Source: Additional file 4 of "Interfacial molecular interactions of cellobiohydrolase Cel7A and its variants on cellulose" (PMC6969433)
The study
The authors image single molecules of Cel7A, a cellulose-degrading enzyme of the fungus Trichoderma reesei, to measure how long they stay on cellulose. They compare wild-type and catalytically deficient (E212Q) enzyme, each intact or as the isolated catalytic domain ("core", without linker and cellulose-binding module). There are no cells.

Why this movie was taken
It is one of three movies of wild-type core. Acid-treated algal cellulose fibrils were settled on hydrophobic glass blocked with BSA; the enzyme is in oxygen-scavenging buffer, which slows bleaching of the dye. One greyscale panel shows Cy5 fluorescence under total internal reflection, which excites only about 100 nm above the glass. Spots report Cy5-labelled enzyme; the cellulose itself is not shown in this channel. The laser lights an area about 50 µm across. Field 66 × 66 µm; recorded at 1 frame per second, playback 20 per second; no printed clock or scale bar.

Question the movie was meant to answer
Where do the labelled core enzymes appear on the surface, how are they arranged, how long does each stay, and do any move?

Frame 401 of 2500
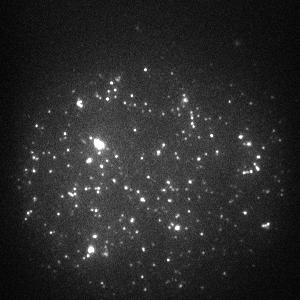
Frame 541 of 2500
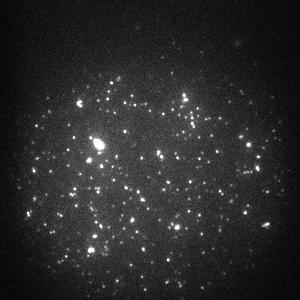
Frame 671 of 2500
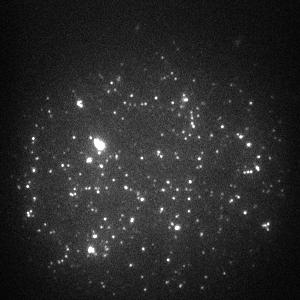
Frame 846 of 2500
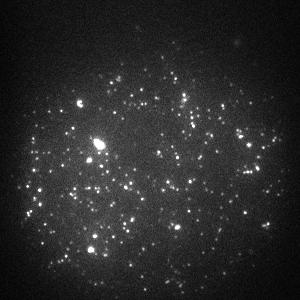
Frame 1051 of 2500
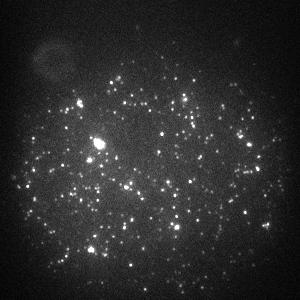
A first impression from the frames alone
Brief elongated enzyme signals on or near occupied rows: possible fast sliding or flexing fibril segments. Seen: most cores are round, but a few frames hold one elongated signal, roughly 1-2 µm long, among round neighbours. Clear cases are a slanted dash in the arc at frame 642 and a curved streak in the slanting line near frames 1783-1789. Neighbours stay round, which argues against focus or stage motion. Established: processive Cel7A moves nanometres per second, so cutting cannot smear a spot this far in a 1 s frame. Inference: a weakly held core without its binding module may briefly slide along a fibril before threading or leaving. A flexing fibril end, or two unresolved cores, could look the same. The notes treat these streaks singly; their recurrence on or near rows could point to a search mode.

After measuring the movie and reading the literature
Elongated enzyme spots are mostly unresolved neighbouring spots
At four of the five reported times the elongated cellulase signals mostly come from two or three neighbouring fixed spots lit together, and the fifth is a moving streak that crosses its row, so this movie gives no good evidence that enzymes slide fast along cellulose to search.

The first reader saw a few elongated signals on or near rows of enzyme spots and asked whether a core without its binding module slides fast along a fibril. The test that would prove this, following one spot through consecutive short exposures with the cellulose visible, cannot be run: the file shows no cellulose and gives every fifth frame.

The elongation is real in 5 of 5 reported events, at four distinct places, with round neighbours. In four of the five, the outer parts coincide with fixed spots. Frames 286 and 1781-1791 show the same pair, 0.9 um apart and separate before and after; 1926 is a lasting pair and 2426 a lasting trio. Two details resist: a midway signal fills the gap at 1781-1791, and frame 286 has some light off both sites. A third molecule would explain the first; that is inference.

Across the movie, both ends of 77% of 780 fitted elongated detections recur in at least 20 other frames; rotated ends never do. The same holds in 4 of 4 other full-field movies, two with inactive E212Q. By event, 79% of 407 have both ends occupied separately; 74 have one end that rarely recurs. Raw axes favour the row (0.38), but E212Q core gives 0.50. Against a simple reading, resolved pairs here align less (0.11, wide interval).

The arc event (641-656) is the exception. It lies across the row, is several times brighter than a typical isolated spot, and shifted about 0.9 um in 15 s before vanishing. A loose cluster or fragment is likelier than one sliding core, but that is untested.

I then removed lasting sites and fitted what remained, recovering 84-99% of injected 1.1 um streaks. In 125 frames 472 of 5,427 brief signals were elongated, more than in the other four movies (1.0-4.8%). Chance superposition predicts 43 of 94 bright ones but only 65 of 469 overall, so an excess is unexplained. In this movie these axes show no preference for the row. Weak preferences appear in the other core movies, including E212Q core, so a small sliding minority is not excluded. Bright off-site candidates number 42, 13 and 0 in the three wild-type-core movies, and 4 and 0 in E212Q core and intact: no stable property of core.

The source paper already says movement is rare and hard to prove at this pixel size, and that crowding hampers spot finding. The nearest paper opened, PMC8390518, saw jumps but no diffusion along cellulose. The finding is mainly optical blending of neighbours; cause is untested for the remainder.

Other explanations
1. Fast sliding along fibrils as a search mode: about 5%. For: raw axes favour rows (0.38), more than resolved pairs here. Against: E212Q core gives 0.50; brief elongated signals here show no row alignment in three flux bins, 0.07+-0.06, 0.05+-0.08, -0.09+-0.08 (n=163, 78, 69). Weakly positive values occur elsewhere (0.18+-0.10 in WT core file 3; 0.14+-0.07 in WT core file 5; 0.15+-0.08 to 0.37+-0.23 in E212Q core). The row axis is inferred from the site map, and the test was not validated with injected row-parallel streaks, so a small sliding minority is not excluded.
2. Flexing fibril segment: about 5%. The paper's example moves a whole segment and leaves it displaced (Fig. 9); here outer spots return to the same coordinates. Not testable without a cellulose channel.
3. Hopping or wandering on blocked glass within 1 s: plausible for part of the brief signals, unproven; some break into two blobs.
4. Chance overlap of brief molecules: superposed distant frames predict 65 of 469 elongated overall, 54 of 213 above flux 600, 43 of 94 above 900, 12 of 19 above 1500. So an excess remains. The superposition is noisier and loses candidates (4968 against 5382), so it underestimates. Point-source false calls were 0-3% in 120 injections each.
5. Stage or focus jump: neighbours stay round. Compression grid: cos4theta 0.01, 0.04, -0.12.

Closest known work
PMC6969433 (source, opened in part): rare lateral movement, crowding and kinks reported; streaks not. Nearest other paper, PMC8390518 (passages opened): quantum-dot TrCel7A, most static, about 10% processive at 3.2 nm/s over 39 nm; rapid jumps within 100 nm read as unbinding and rebinding, possibly a search; no diffusion along cellulose seen. Same question; differs in intact enzyme, bacterial cellulose and nanometre tracking. PMC13315674 (passages opened): Cel7A without CBM, no significant difference in processive fraction, speed or run length on bacterial cellulose. PMC4682103, PMC8010709, PMC10824242: search openings only. Jung et al. 2013, cited in the supplement, not found. Nothing biological is left as new beyond one unexplained moving object (641-656) and an uncharacterised excess of brief elongated signals.

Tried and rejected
First detector (raw frames, moment ellipticity) found only 2 and 20 of 300 injected 1.1 um streaks, so it says nothing about absence of smears; replaced by temporal-median residuals with elliptical fits: 84-99% of 1.1 um streaks, but 30% of 2 um streaks at flux 600. One run failed on a fitting bound and was repeated. The recurrent-end test does not settle the brief signals: both ends recur in 8-12% (rotated 2-5%), neither in 38-44%, between rotated ends (56-71%) and below injected streaks (68%). Total light does not separate one smeared molecule from two: isolated-spot flux is broad (IQR 507-1443). Not run: step counting, and per-site separate occupation at 1926 and 2426.

